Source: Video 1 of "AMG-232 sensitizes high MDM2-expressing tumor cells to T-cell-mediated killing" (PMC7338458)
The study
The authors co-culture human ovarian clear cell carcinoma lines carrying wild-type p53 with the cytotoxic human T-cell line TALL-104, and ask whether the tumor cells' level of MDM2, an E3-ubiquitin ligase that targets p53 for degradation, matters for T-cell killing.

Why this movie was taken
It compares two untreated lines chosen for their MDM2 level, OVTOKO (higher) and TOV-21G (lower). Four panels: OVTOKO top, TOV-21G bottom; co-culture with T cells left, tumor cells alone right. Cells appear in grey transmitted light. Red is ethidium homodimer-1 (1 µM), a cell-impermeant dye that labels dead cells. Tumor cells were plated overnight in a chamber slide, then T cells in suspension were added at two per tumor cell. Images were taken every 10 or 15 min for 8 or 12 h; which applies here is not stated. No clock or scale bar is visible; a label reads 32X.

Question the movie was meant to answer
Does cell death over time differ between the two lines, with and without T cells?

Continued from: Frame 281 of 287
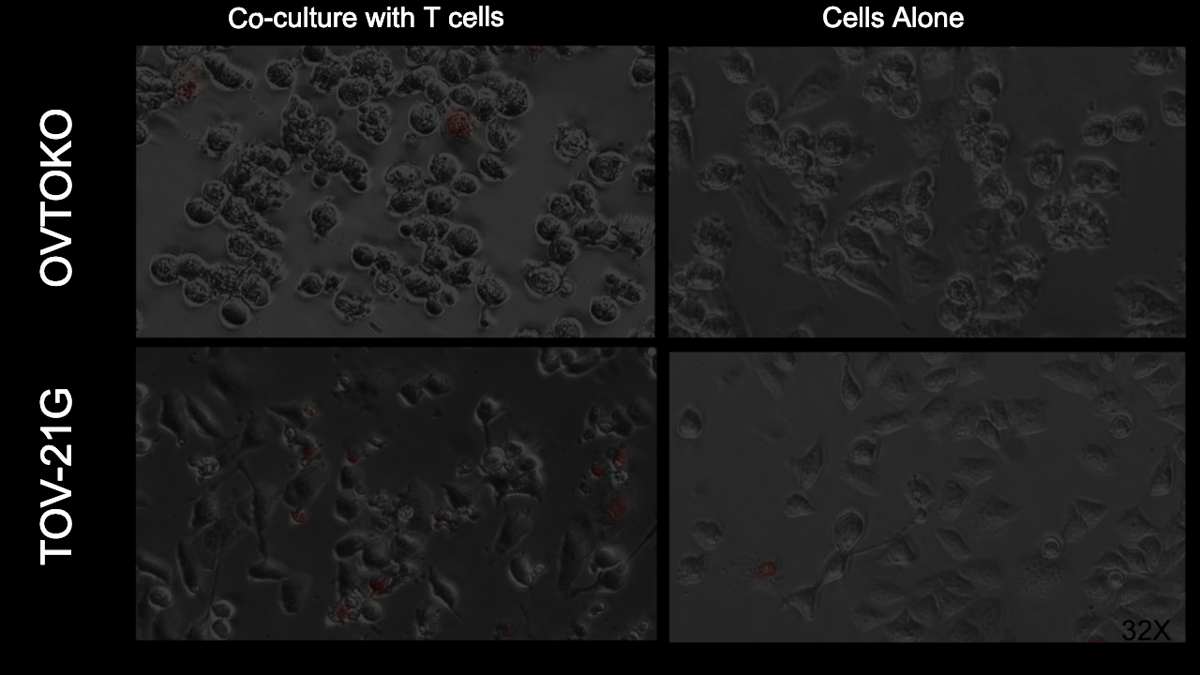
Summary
TALL-104 T cells are known from other work to kill by docking and releasing perforin and granzymes; p53, restrained by MDM2, might help the target die, and in other tumors wild-type p53 favours granzyme B killing [PMC6754511]. Ethidium homodimer-1 reports only the last step, membrane rupture. No clock is shown; the movie holds 47 visible time points, so if steps are even it spans about 7.7 h at 10 min or 11.5 h at 15 min.

TOV-21G cells with T cells began with about four labelled sites, had 10 to 12 by frame 109 (about 3 or 4.5 h), then gained more slowly, reaching roughly 15. In the clearest cases a tumor cell touched by a small motile cell contracted and blebbed or ballooned, and took up dye several time points later. One cell collapsed abruptly near frame 157 yet was only faintly labelled much later. Many sites were small, and most large, spread cells still excluded the dye. TOV-21G alone had one death by frame 73 (about 2 or 3 h) and a second site late.

OVTOKO cells with T cells kept one early corpse and gained a second by frame 181 (about 5 or 7.5 h), which ballooned about two time points before it admitted dye. A label at the top edge came and went. OVTOKO alone stayed unlabelled while moving vigorously.

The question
The movie answers this partly. Membrane rupture increased more in TOV-21G with T cells (compare frames 16, 109 and 272) than in OVTOKO with T cells, which ended with two clear large corpses, a few specks and an uncertain edge label. Without T cells, TOV-21G reached two labelled sites and OVTOKO none, so T cells are associated with more death in both lines, only weakly in OVTOKO.

This fits greater killing of the lower-MDM2 line but cannot establish it. There is one field per condition, TOV-21G co-culture starts with more labels, small sites may be T cells, cell numbers differ, the dye misses or delays some deaths, and neither MDM2 nor p53 is manipulated.

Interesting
1. OVTOKO cells repeatedly round, bleb and regroup without rupture, even alone. This could be bleb-based motility or weak adhesion, and might hinder stable T-cell contact. I am confident about the behaviour, not its effect. Test: label the T cells, measure contact times, and inhibit ROCK or myosin II.

2. TOV-21G co-culture deaths accumulate early, then slow. T cells may become exhausted, or only some tumor cells may be susceptible; one T-cell-like body also ended attached to a corpse. Confidence is moderate for the slowing, low for the cause. Test: add fresh T cells late, and use separate tumor and T-cell labels with a caspase reporter.

3. Swelling comes before dye. Pale balloons appear beside dying cells in both co-cultures before clear labelling, whereas the TOV-21G cell that died without T cells stayed flat around a labelled nucleus. Granzyme B can cut gasdermin E and cause swelling and lysis [PMC7794676], and late apoptosis or necroptosis could also do it. The order is clear in a few cells; the route is a guess. Test: image annexin V and caspase-3 activity, with gasdermin E deleted or caspase, necroptosis or perforin blocked.

